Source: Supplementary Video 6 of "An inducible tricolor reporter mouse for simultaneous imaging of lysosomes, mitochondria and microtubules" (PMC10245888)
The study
The authors built a Cre-dependent mouse reporter, ROSA-Kaleidoscope, that makes three fusion proteins in the same cell: BFP-Lamp1 (lysosomes), MLS-mKate2 (mitochondria) and EGFP-alpha-Tubulin (microtubules). They use it to study organelles in native tissues, mainly the lung.

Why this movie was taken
It is part of a live-imaging set testing the reporter in fresh tissue. Sox9-CreER with tamoxifen switches it on in sparse epithelial progenitors of the mouse embryonic lung (E12.5 or E13.5), kept as an explant at 37°C. One channel is shown in greyscale, most likely EGFP-alpha-Tubulin; the frames do not name it. Unlabelled cells are dark. Spinning disc confocal, 40x air objective, deconvolved. 61 frames; the paper describes imaging over several hours, but the small printed clock appears to run only 0 to 1 min and may not be calibrated, so the frame interval is unsure. Scale bar appears to read 20 µm.

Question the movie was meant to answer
What does this reporter channel show about labelled epithelial progenitors in living lung tissue over time?

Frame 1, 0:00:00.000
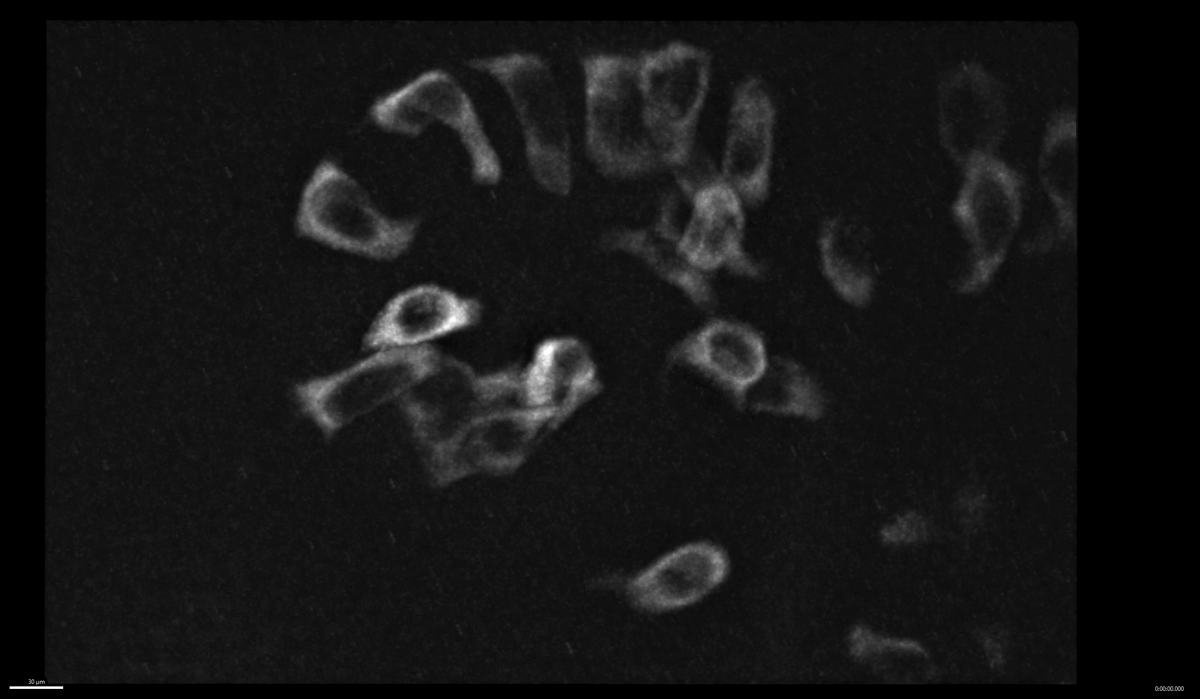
The labelled cells are Sox9-lineage progenitors of the embryonic lung epithelium, a proliferative layer that lines the branching airway buds. Each cell normally stretches between an outer basal surface and an inner apical surface facing the lumen. Microtubules stiffen that long axis, carry organelles along it, and are rebuilt into a spindle at division. In related columnar and pseudostratified epithelia, including embryonic lung, nuclei move toward the lumen and cells round up there to divide. Tamoxifen-activated Cre has switched on the reporter in only some cells, so single outlines stand out against unlabelled neighbours. The movie can test whether these cells hold their shape, move or divide in the explant.

At the start, elongated cells point inward around a dark centre, which is probably the bud lumen, perhaps partly filled by unlabelled epithelium. One bends into a narrow process that reaches inward. The signal fills the cytoplasm and leaves an oval nucleus dark in many cells, as expected for EGFP-alpha-Tubulin in interphase; single microtubules are not resolved. I see no clear spindle. The compact, brightest cell bordering the centre could be rounding for mitosis, but overlapping cells or higher expression would look similar, so later frames must decide.

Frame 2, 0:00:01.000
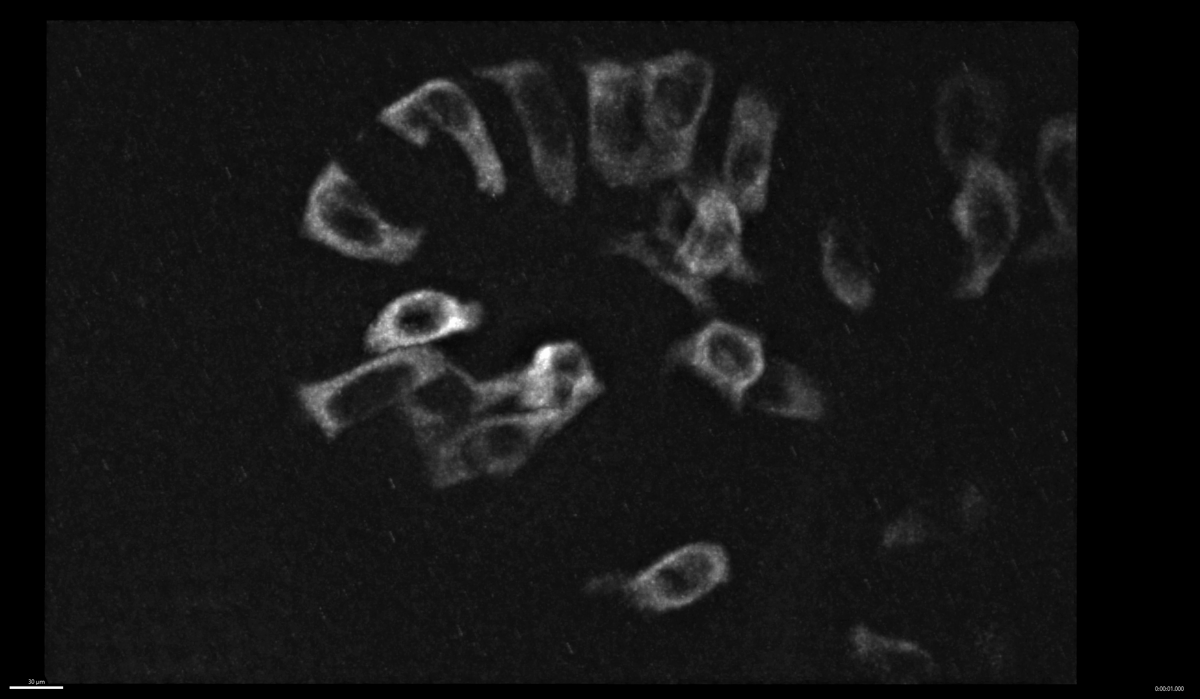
The progenitors keep their columnar, interphase organization while the epithelium as a whole shifts slightly. Cells along the far arc of the bud move together toward the centre by about a twentieth of a cell's height, whereas those on the opposite side move less than half as far. Labelled cells outside the bud, beyond the end of the arc, shift the same way. Because neighbours move as a group, inside and outside the bud, this is probably tissue deformation or settling of the explant, not individual migration.

Some cells also reshape. The bent cell's outer end, probably its basal side, now forms a sharper hook, which could be remodelling of a basal foot or more of it entering the focal plane. In the brightest cell bordering the centre, the single dark area now looks like two, separated by a tubulin-rich band. That could be a lobed nucleus, overlapping cells or a change of focus; no spindle or midbody is visible, so division remains unproven.

Shape changes this large in one second would be surprising, so the real interval is probably longer than the clock suggests. The printed scale bar is doubtful too, because it would make these nuclei 25 to 33 µm long, so distances are safer in cell heights.

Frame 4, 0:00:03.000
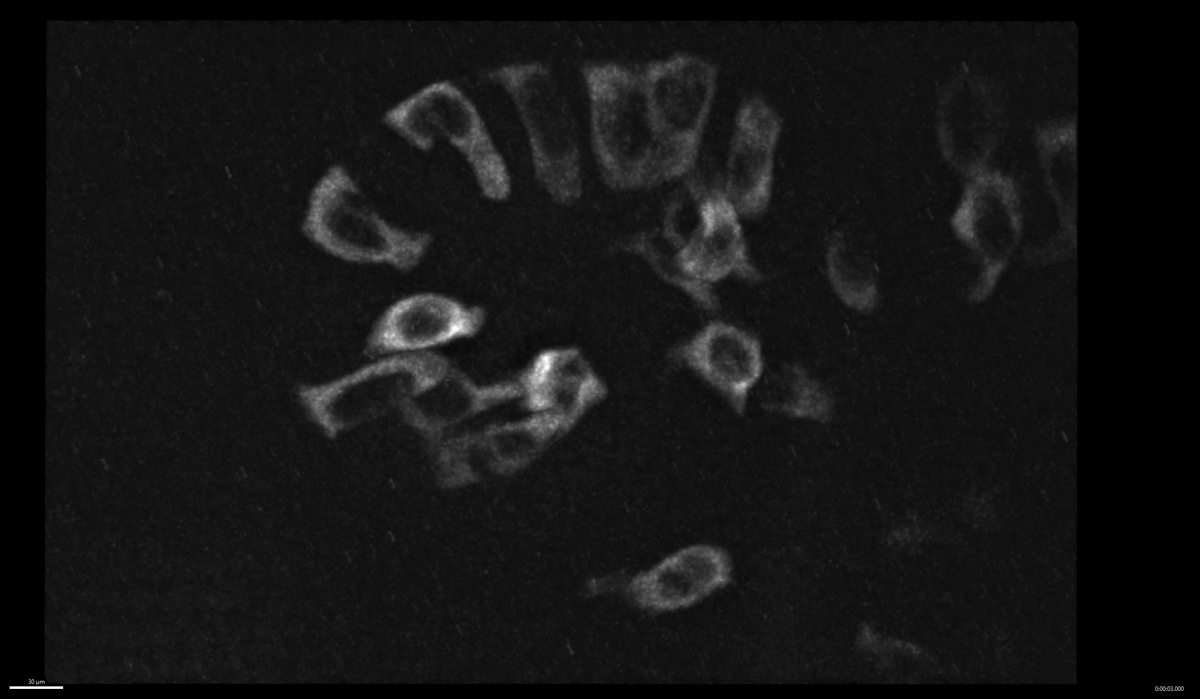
The progenitors stay in interphase form while the tissue goes on shifting gently. Cells of the far arc move toward the centre again by a few percent of a cell's height, and this time the cells on the opposite side move in the same direction by about as much. A shift shared by both walls is drift of the explant more than bending of one wall, and it again speaks against individual migration.

In the brightest cell bordering the centre, the tubulin band that split the dark area dims, leaving a broader, mottled nuclear region beside a persistent bright flank. This weakens the lobed-nucleus idea and gives no support for division; the earlier split was probably an overlapping neighbour or a slightly different optical level. The bright flank could be dense microtubules along the cell's side, or two cells stacked.

The tissue is probably also shifting in depth: a dark nucleus ringed by tubulin becomes clearer in the cluster across the centre, while several cells outside the bud fade. The bent cell keeps its hooked outer end, so that shape is stable over this interval.

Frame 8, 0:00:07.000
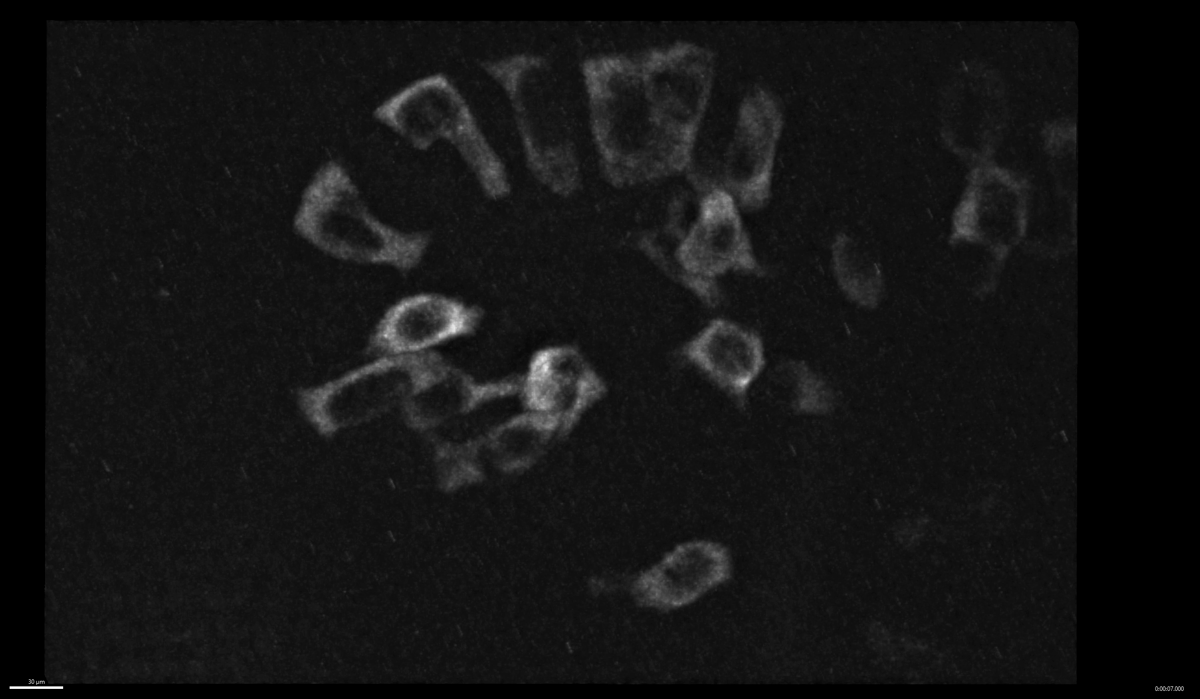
The bud wall is now relaxing or expanding outward, reversing the earlier inward shift. Across the far arc, the progenitors' outer ends move outward by about a twentieth of a cell's height. In the bent cell and its neighbour on the side wall the inner ends stay nearly in place, so these cells look about 5% longer along the apicobasal axis; the next column along the arc simply moves outward whole. Tissue strain, perhaps from lumen pressure or surrounding mesenchyme, could do this, but tilt or drift in depth probably contributes: one ringed nucleus in the cluster across the centre fades while its neighbour's becomes clearer.

In the bent cell, tubulin now closes around a rounded dark nucleus at the outer end, above a thinner inward process. The earlier "hook" was therefore probably part of this nucleus-bearing cell body, not a basal foot, fitting a pseudostratified cell with its nucleus held basally.

The brightest cell's dense flank broadens into a rounder, tubulin-filled body with only small dark patches. Mitotic rounding becomes more plausible, but no spindle is resolved and overlap remains possible.

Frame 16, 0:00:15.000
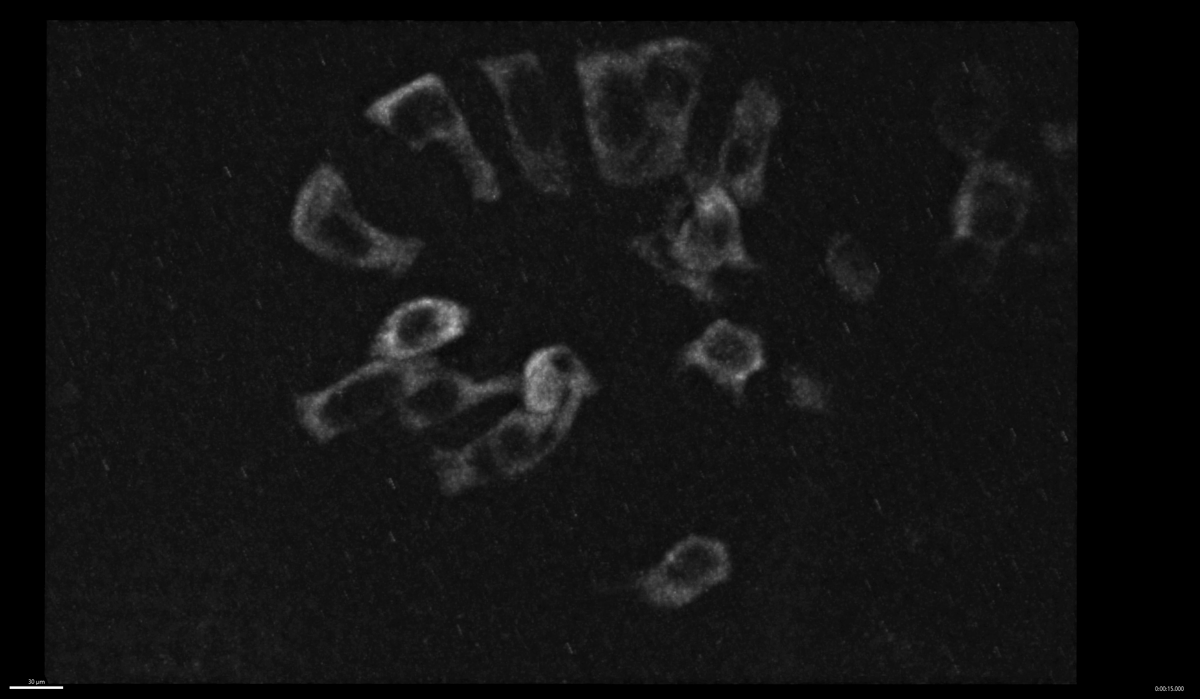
The labelled progenitors remain mostly columnar and in interphase, but one candidate for division is now easier to isolate. What I had been calling the brightest cell at the centre is probably at least two cells. The lower neighbour, with its own tubulin-ringed nucleus, appears to send a slender process along the flank of a compact, rounded body and on toward the lumen. That body stays rounded throughout and is filled with tubulin, with no large nuclear void; the small dark hole lies off to one side. Rounding at the lumen with tubulin in the nuclear space would fit early mitosis, after nuclear envelope breakdown, but a slice through cytoplasm above or below a nucleus would look the same. No spindle is visible.

The far-arc cells shift slightly further outward and sideways as a group. The oval cell near the centre and the isolated cell outside the bud lose their thin tips, through retraction or loss of focus. Signal dims in many cells, probably from bleaching or depth drift rather than microtubule loss.

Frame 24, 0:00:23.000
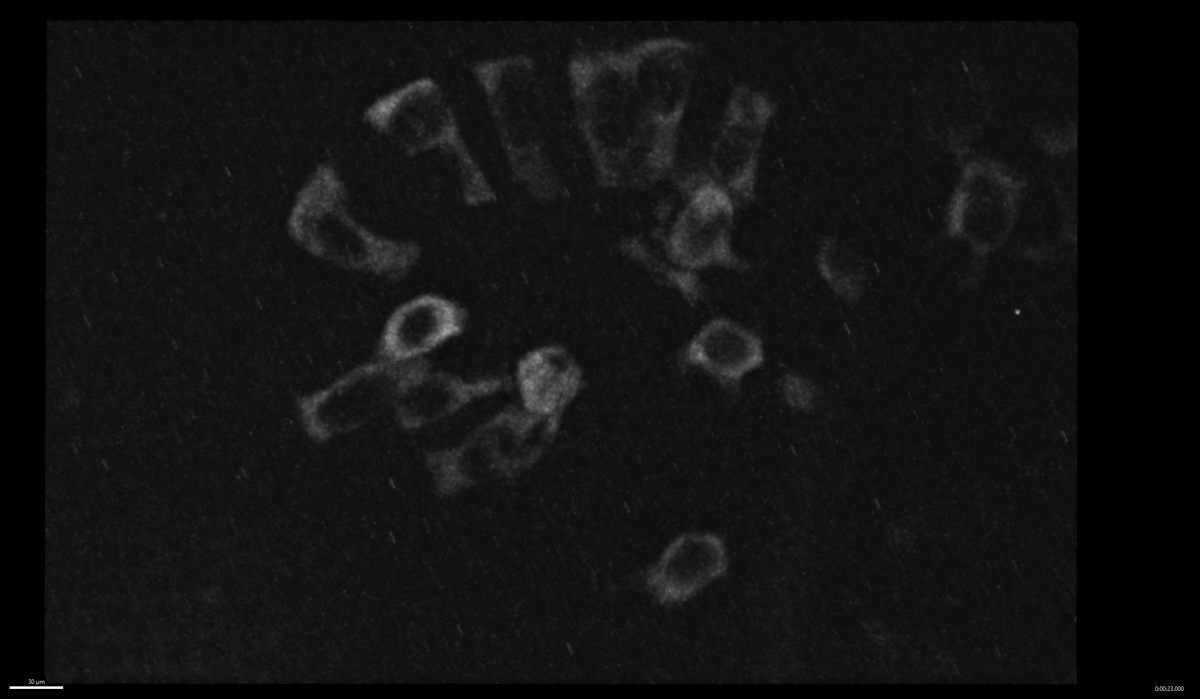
The rounded cell at the lumen is still the best candidate for mitosis, but this interval does not settle it. Its outline becomes rounder mainly because the neighbour's process along its flank, and the pointed tip that reached past it toward the lumen, fade into the edge of the body. The body itself stays evenly mottled with tubulin while the dark hole at its side shrinks. A cell in which the nuclear envelope had become permeable would let tubulin into the nuclear space, as other dividing cells do (PMC5778756). An optical plane sliding off the process and into cytoplasm above or below a nucleus would look the same, and rounding before extrusion is a third possibility. No two-poled spindle, furrow or midbody is visible.

A depth shift is probably contributing, because separate cells change together. The polygonal cell across the lumen shows a cleaner nuclear ring as its outward spike fades, the star-shaped cell beside it keeps its projection but loses contrast around its nucleus, and the isolated cell outside the bud loses its faint tail. The far-arc progenitors drift slightly sideways as a group yet stay columnar with dark interphase nuclei, so the epithelium keeps its organization.

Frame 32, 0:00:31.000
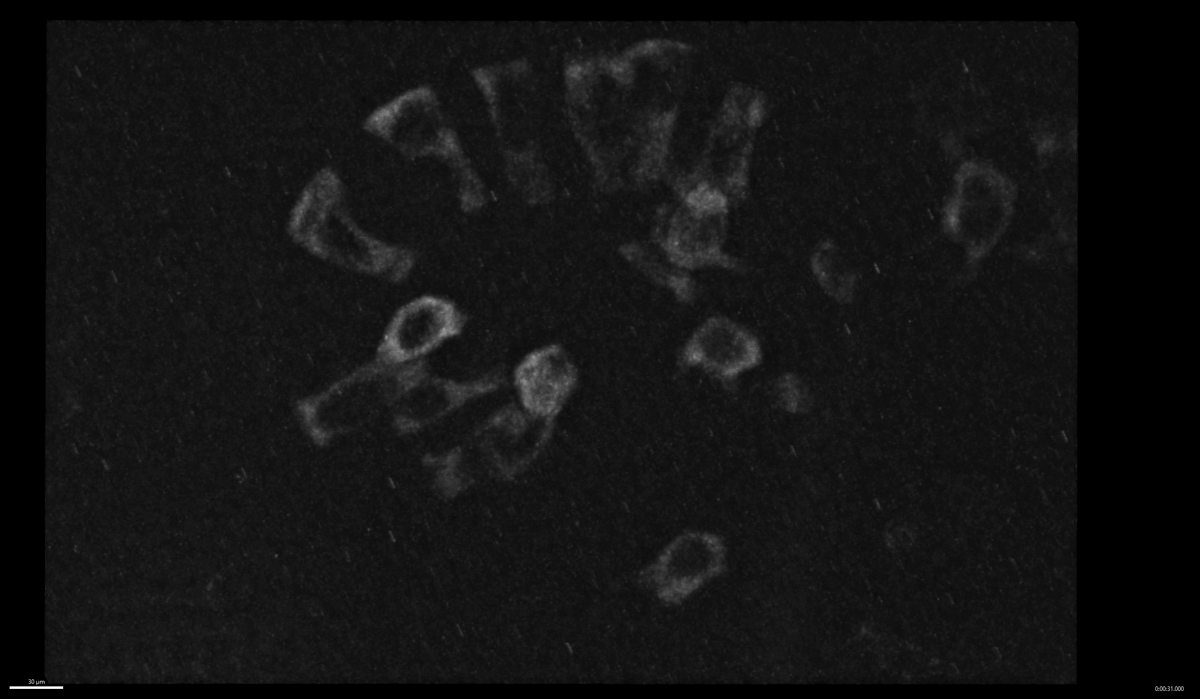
The rounded cell at the lumen holds its compact form without dividing. Its small dark hole fills in gradually until tubulin looks almost evenly mottled across the body, with no spindle poles, furrow or midbody. If the movie spans hours, this cell has stayed rounded and tubulin-filled for perhaps an hour, about as long as a typical mammalian mitosis or longer, so ordinary division becomes less convincing. Arrest, pre-extrusion rounding, or a slice through cytoplasm away from the nucleus remain possible; if the clock is literal, timing says nothing.

The lower neighbour's thin process still reaches the rounded cell's edge and can be followed back around that neighbour's own dark nucleus.

The bent cell moves toward the lumen by about a twentieth of a cell's height while its neighbours move in by much less, a small local inward step of the wall. Across the lumen, the star-shaped cell's body dims, so the tubulin-rich cap it has carried from the start now stands out; this could be dense microtubules or an overlapping cell's end. The far-arc progenitors fade but stay columnar. Their shape has not collapsed, although fluorescence of unpolymerized tubulin would also fill the cytoplasm, so the outlines cannot show how much microtubule polymer remains.

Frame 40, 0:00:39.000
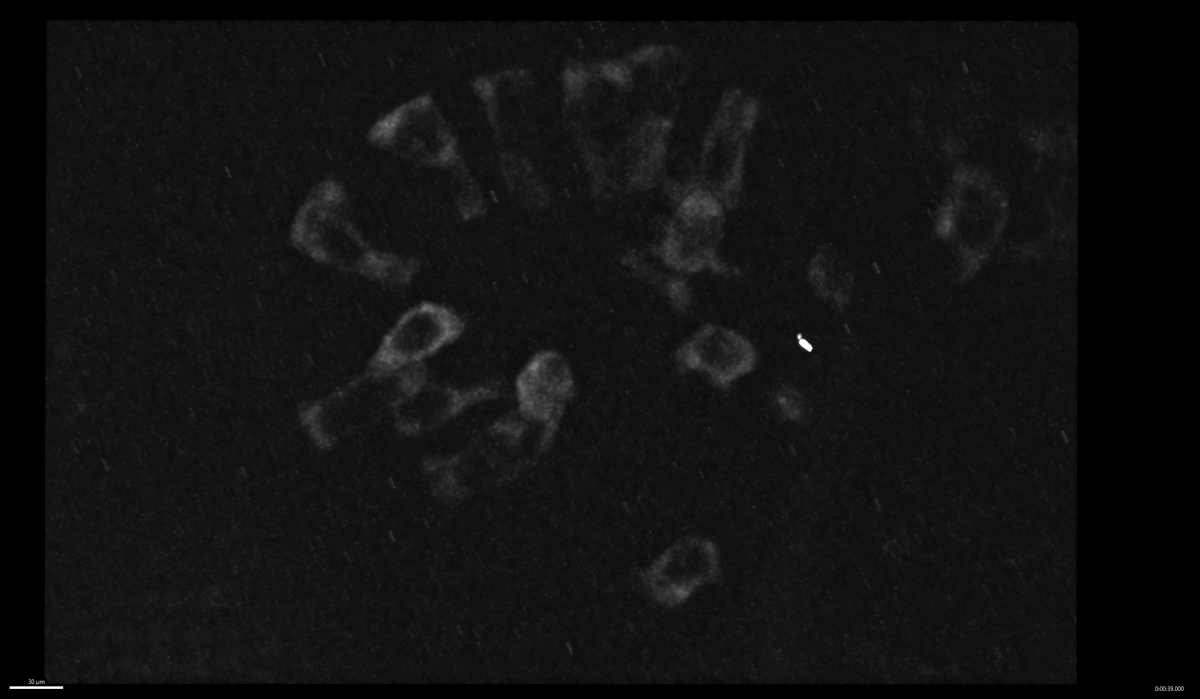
The progenitors keep their interphase architecture, and the rounded cell at the lumen still does not divide. Its tubulin stays mottled throughout the body, with no paired poles, furrow or midbody, so a normally progressing mitosis gains no support.

The thin process at its lower flank persists while the neighbour's nuclear ring fades. For most of this interval the process curves on around the neighbour's dark nucleus, so it most likely belongs to that neighbour. A basal tether of the rounded cell, as cells dividing at the lumen often keep in other pseudostratified epithelia, is therefore not shown here.

Across the lumen, the star-shaped cell's tubulin-rich cap softens and widens into the body below, so an overlapping cell end now seems likelier than a microtubule-organizing focus. Cells inside and outside the bud, on every side, shift together by a few percent of a cell's height, pointing to movement of the whole explant. The bent cell again moves a little further toward the lumen than its neighbours, so slight narrowing of the bud may be added to that drift. Continued dimming probably reflects bleaching more than loss of microtubules.

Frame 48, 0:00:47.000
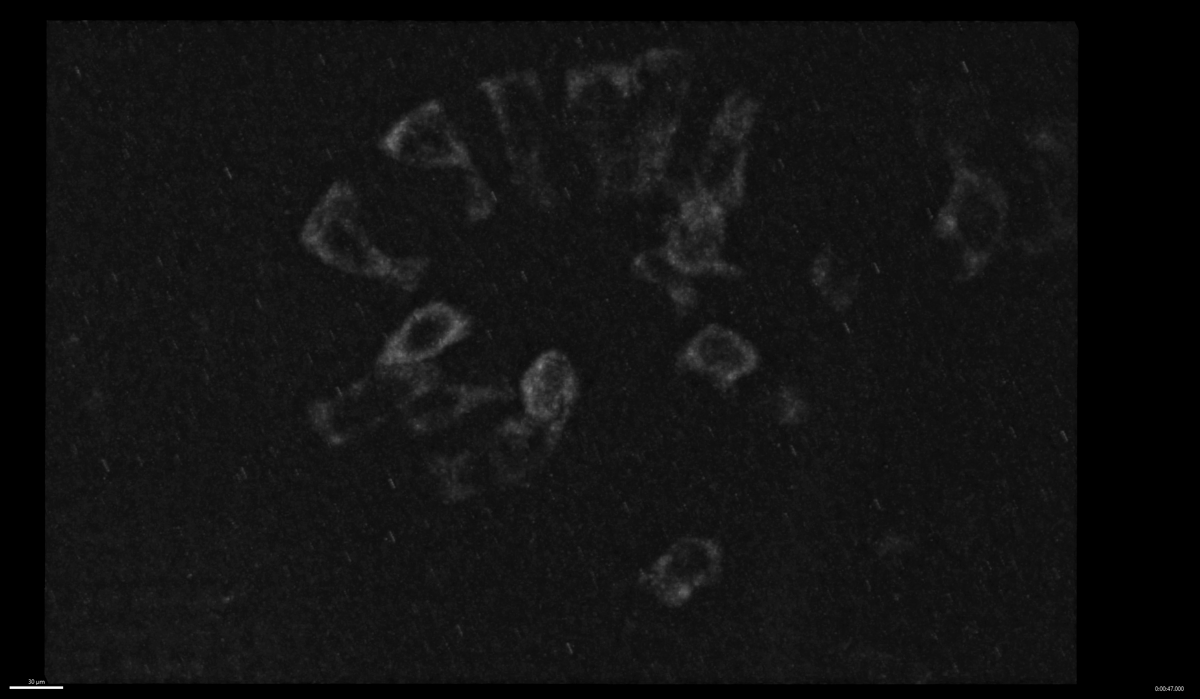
The bud is narrowing as its side wall moves in, while the progenitors stay columnar and in interphase. The side-wall cells shift steadily toward the lumen by roughly 7% of a cell's height over the interval. The motion falls off across the tissue: adjoining far-arc cells, the oval cell and the cells beneath it follow closely, the rounded cell moves about half as far, and the opposite wall and labelled cells outside the bud hardly move. That gradient points to local deformation, so whole-explant drift, favoured last time, does not explain this motion. Relaxing lumen pressure or pull from unlabelled mesenchyme could cause it. Neighbours keep their order, so individual migration is unlikely.

The rounded cell still does not divide. It looks slightly narrower, with a sharper tubulin-rich rim around a mottled interior, but no paired poles or furrow. A slice grazing an interphase nucleus would fit, so mitosis remains unsupported. The neighbour's process at its lower flank fades but stays traceable.

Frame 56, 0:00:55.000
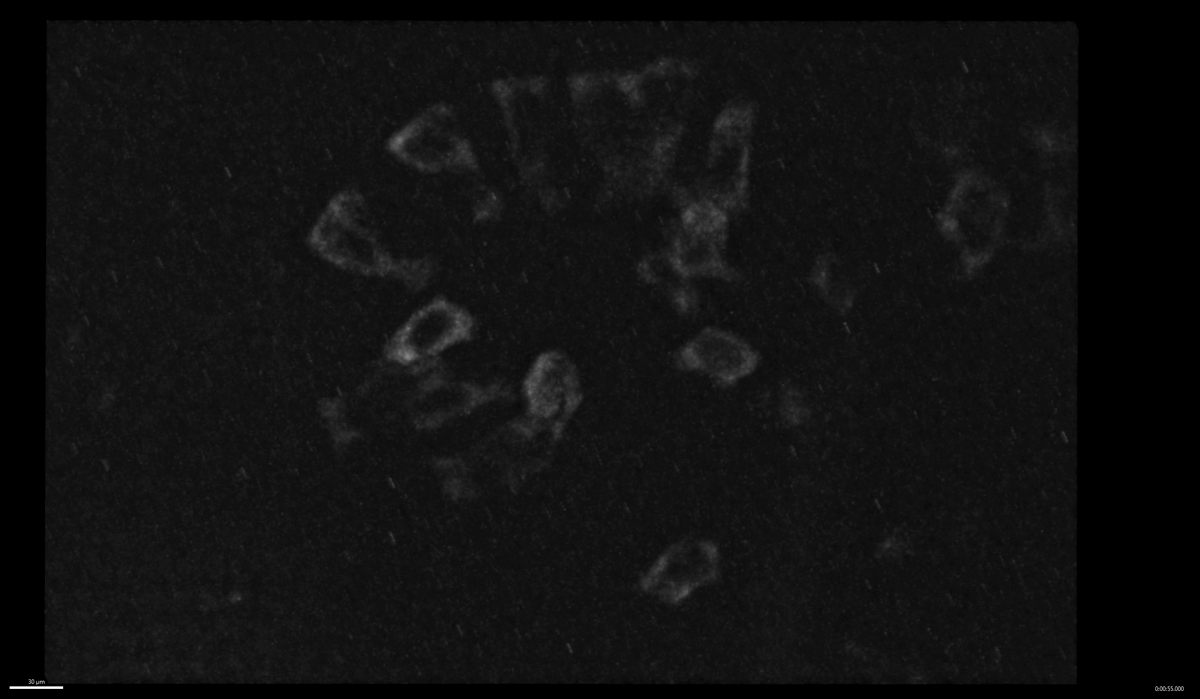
The bud keeps narrowing from the same side, and its progenitors stay interphase. Side-wall and adjoining far-arc cells move lumenward by about a twentieth of a cell's height, mostly late in the interval, while the rounded cell shifts less and the opposite wall barely moves. This repeat supports slow local deformation of the epithelium over individual migration.

Beside the rounded cell, a dark slit becomes clear again between its mottled body and a tubulin-rich strand that curves along its flank into the lower process. A similar slit separated body and strand before the two merged in the image around 0:23, so its return fits two closely pressed cells seen at changing depth better than a new gap forming within one cell. The strand is most simply the neighbour's process. No spindle or furrow appears.

The bent cell's inner tip now looks almost cut off from its nucleus-bearing body. Its neck probably left the plane, since the oval cell's basal tail and the cluster beneath it lose detail too; true severing is unlikely.

